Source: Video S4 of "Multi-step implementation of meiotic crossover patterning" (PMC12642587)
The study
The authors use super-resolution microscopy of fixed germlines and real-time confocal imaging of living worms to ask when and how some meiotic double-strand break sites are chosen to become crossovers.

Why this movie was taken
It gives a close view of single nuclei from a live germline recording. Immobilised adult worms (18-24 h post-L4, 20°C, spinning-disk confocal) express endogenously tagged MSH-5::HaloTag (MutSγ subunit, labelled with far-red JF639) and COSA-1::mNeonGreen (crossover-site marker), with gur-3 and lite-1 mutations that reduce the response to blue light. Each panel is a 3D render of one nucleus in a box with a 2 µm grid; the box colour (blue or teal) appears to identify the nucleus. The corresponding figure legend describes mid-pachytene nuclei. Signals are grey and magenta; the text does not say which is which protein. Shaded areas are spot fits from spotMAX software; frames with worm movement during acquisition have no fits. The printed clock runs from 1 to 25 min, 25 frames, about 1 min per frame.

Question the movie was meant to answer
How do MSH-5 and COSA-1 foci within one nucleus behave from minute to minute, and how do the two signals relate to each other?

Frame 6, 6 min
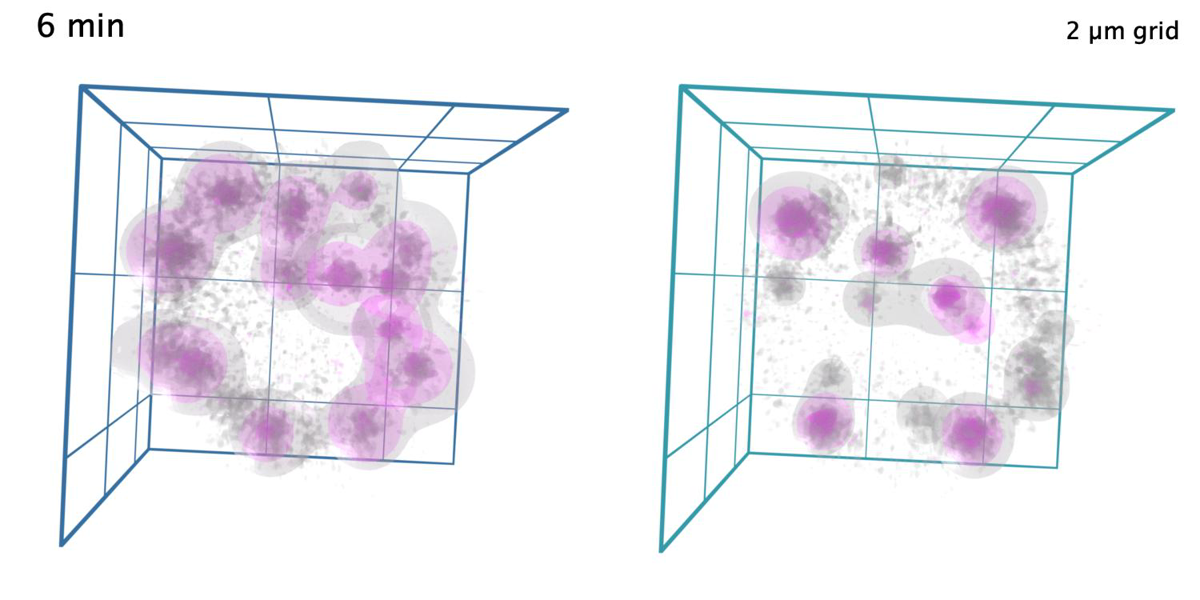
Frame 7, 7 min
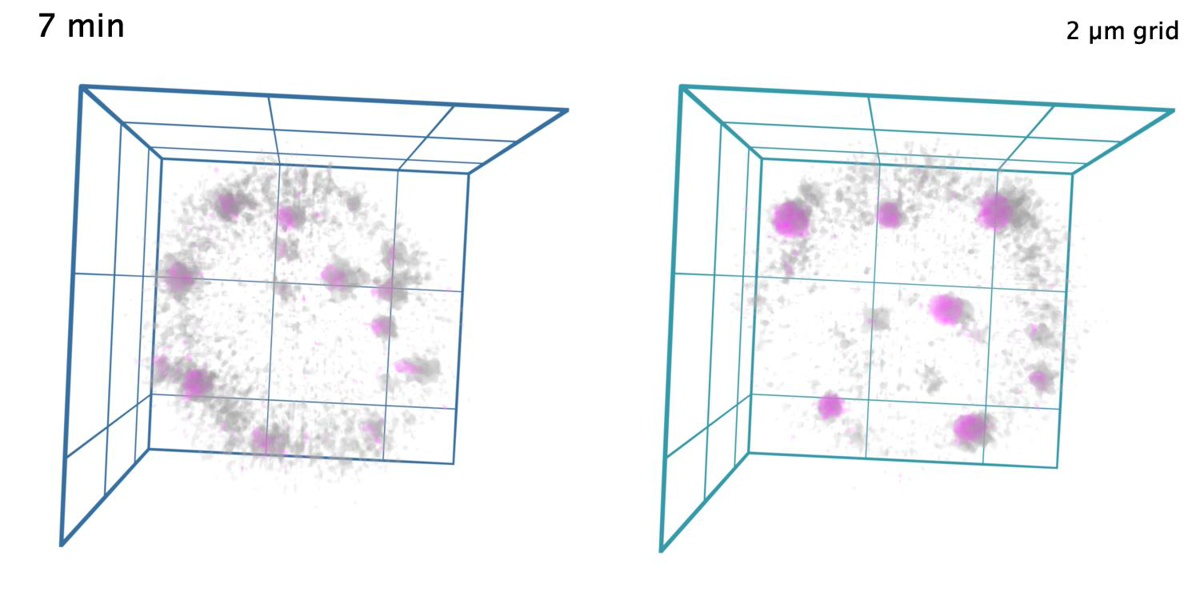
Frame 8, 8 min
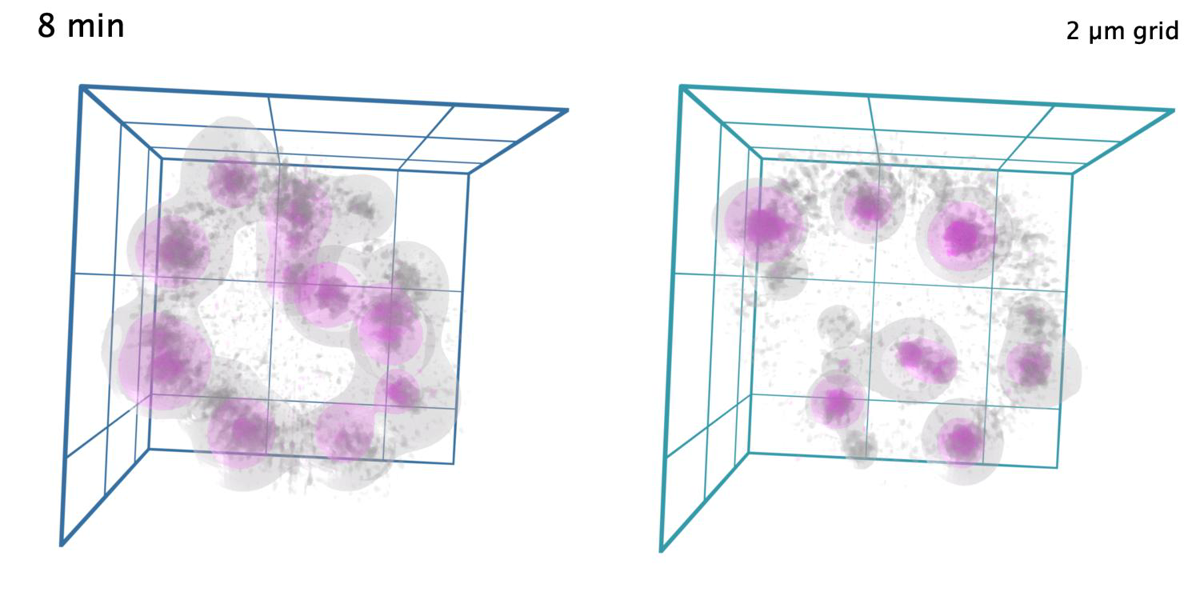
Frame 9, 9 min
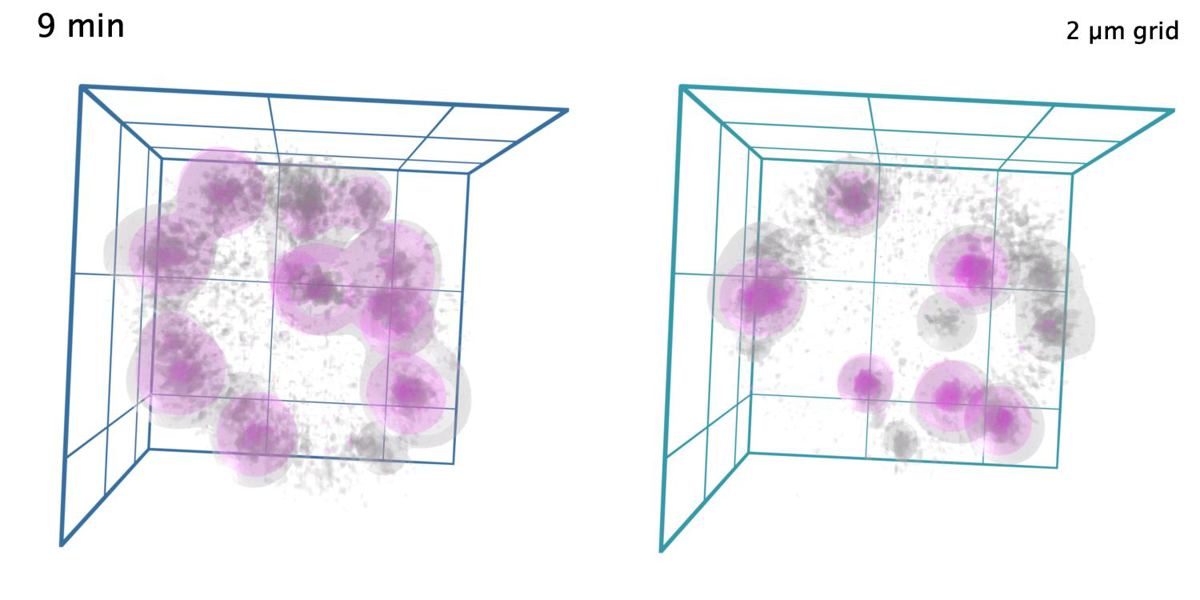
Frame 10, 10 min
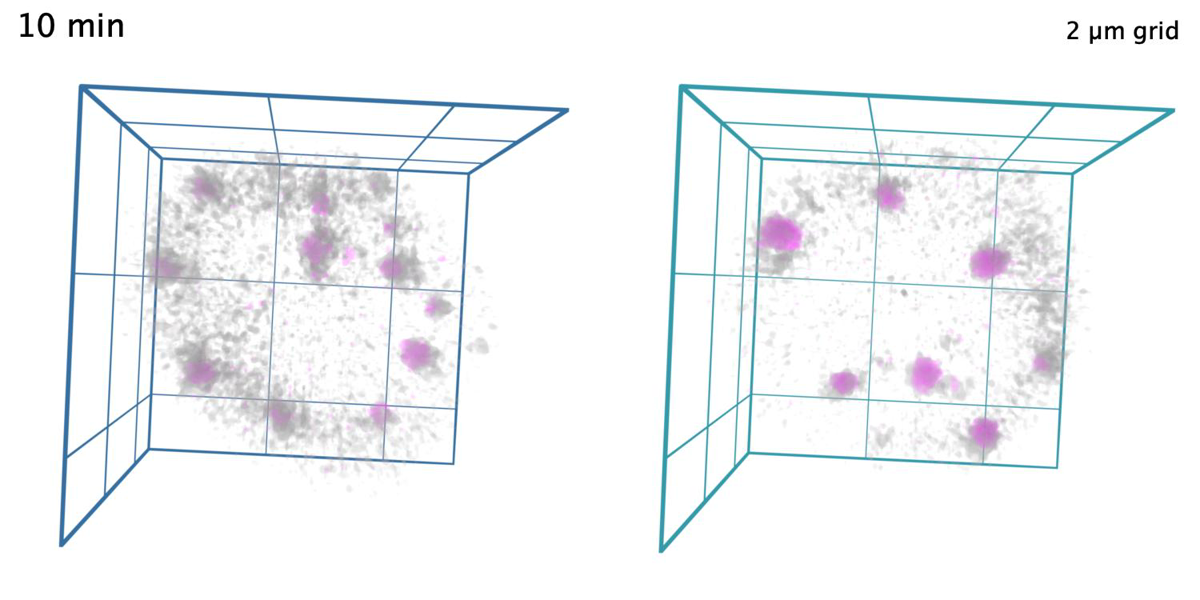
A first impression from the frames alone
A seventh, non-designated site repeatedly gains and loses a compact core in a nucleus that otherwise looks settled. Seen: a broader-marker cluster near the right rim carries a small compact core at 6-8 min (fitted at 8) and again at 10 min. It has little or none at 13-17 min, a distinct core at 18, none at 19, a trace at 22 and a small core at 25. The six strong foci persist meanwhile. Inference: if the markers are MSH-5 (broader) and COSA-1 (compact), a site that keeps MutSγ may still sample COSA-1 after six sites dominate, so exclusion of extra sites would be dynamic, not a one-time removal. Rotation and nearby clusters make continuous identity uncertain.

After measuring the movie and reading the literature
An extra repair site flickers beside six crossovers
In one living worm nucleus, an extra DNA repair site marked by the protein MSH-5 gains a second crossover protein, COSA-1, weakly and on and off beside six steady sites; the authors already describe this behaviour as 'blinking' foci.

What cannot be tested comes first: this is one site in one nucleus, with no chromosome label, seen in rendered and projected pixels. Its 3D identity and its fate are unknown.

During worm meiosis many break sites carry MSH-5, but only six normally become crossovers, marked by bright COSA-1. The first reader saw a seventh site, at the right rim of the teal nucleus, where the compact marker came and went. The figure key confirms grey as MSH-5 and magenta as COSA-1.

The observation holds. In the render a separate COSA-1 core lies on the rim cluster at 6-11 min, is missing at 13-15 and 17 min, and returns at 18, 22 and 25 min. The same nucleus is in Video S3 without fit overlays. There COSA-1 at the rim MSH-5 peak is in the top 5% of nuclear background in 11 of 20 usable frames: 6 of 7 early, and 5 of 13 late where 0.65 would be expected. So late revisits exceed chance as a group, though each is faint. S3 and S4 are the same recording, so this is not a biological repeat.

Some results count against a clean switch. COSA-1 declines over the movie and tracks MSH-5 (rho -0.64 and 0.62), so fading explains part of the early drop; neither trend exists within 14-26 min. MSH-5 nearly disappears at 19-20 min. Only the 8-min COSA-1 fit is unmistakable, and two clusters share the rim at times. Other extra cores flash at 2, 4 and 5 min.

The interpretation is half right. Transient COSA-1 association fits best, but the cause is untested. 'Looks settled' is wrong: Fig. 2B puts the nucleus about 2.5 h before late pachytene. At the late end of Video S3 only 15 of 1268 MSH-5 detections carry weak COSA-1, against 1775 of 4000 early (repeated detections, not tracked sites). That gives little sign of sampling after designation. Whether exclusion is dynamic cannot be judged from one site.

The paper already reports this. It describes minute-scale fluctuation, citing this movie, and defines blinking COSA-1 foci that disappear and reappear. Fig. 2C prints this nucleus with its 18-min core. Fig. S5C traces blinking foci along chromosomes, essentially the axis-label check requested, and Fig. 3C follows their loss before late pachytene. Fig. S8 limits bleaching as a cause. Earlier fixed work shows faint early COSA-1 lost from most sites.

At most one unplotted two-colour example is left: COSA-1 changing at an MSH-5 site. It is a small, weakly supported extension, so I score it low.

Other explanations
1) A continuously weak COSA-1 level plus noise, focus change and fading. For: rho 0.62 with MSH-5 and -0.64 with time; late values 0-17 lie near control p95-p99. Against: no trend within 14-26 min, yet 5 of 13 frames exceed the top-5% level; Fig. S8 reports stable spot numbers for 40 frames. About 30% for the late revisits, 10% for the whole pattern.
2) Neighbouring sites taking turns. For: two grey clusters at 6, 8 and 9 min; MSH-5 nearly lost at 19-20. Against: mostly one compact MSH-5 spot in S3 at 10-25 min. About 20%.
3) Bleed from a strong neighbour. Real at 12-13 min; not at 7, 10, 18 or 25. Under 10%.
4) Continued sampling in a nucleus already settled. Against: it is mid-pachytene, and at the late end of S3 only 15 of 1268 MSH-5 detections over 27 frames have weak COSA-1, versus 1775 of 4000 early. About 5%.
Rivals overlap.

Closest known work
Nearest: PMC12642587 (source, opened). Same phenomenon, named, counted and chromosome-traced; the traced strain lacks MSH-5 and this site is not traced.
PMC9173770 (passages opened): fixed samples; faint COSA-1 at many early intermediates, lost from most at late pachytene; no live revisits.
PMC13439936 (passages opened): discusses dim early MSH-5/COSA-1 foci and early versus late breaks; no foci dynamics.
PMC11077092 and PMC13192651 (openings in search only): complex formation and late maintenance.
Left as new: at most one two-colour example of COSA-1 changing at an MSH-5 site.

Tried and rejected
Fixed-disc magenta: contaminated by strong neighbours at 13, 14 and 17 min (S4) and 13 min (S3), so components or MSH-5 peaks were used. Fit spheres as evidence: some frames have none and spheres add magenta. Late-pachytene reading: rejected from Fig. 2B. 'MSH-5 stays constant': rejected, it falls from about 100 to about 60 and to 37 at 19-20 min. Pure bleaching: tested, explains part only. Duplicate frames: none.

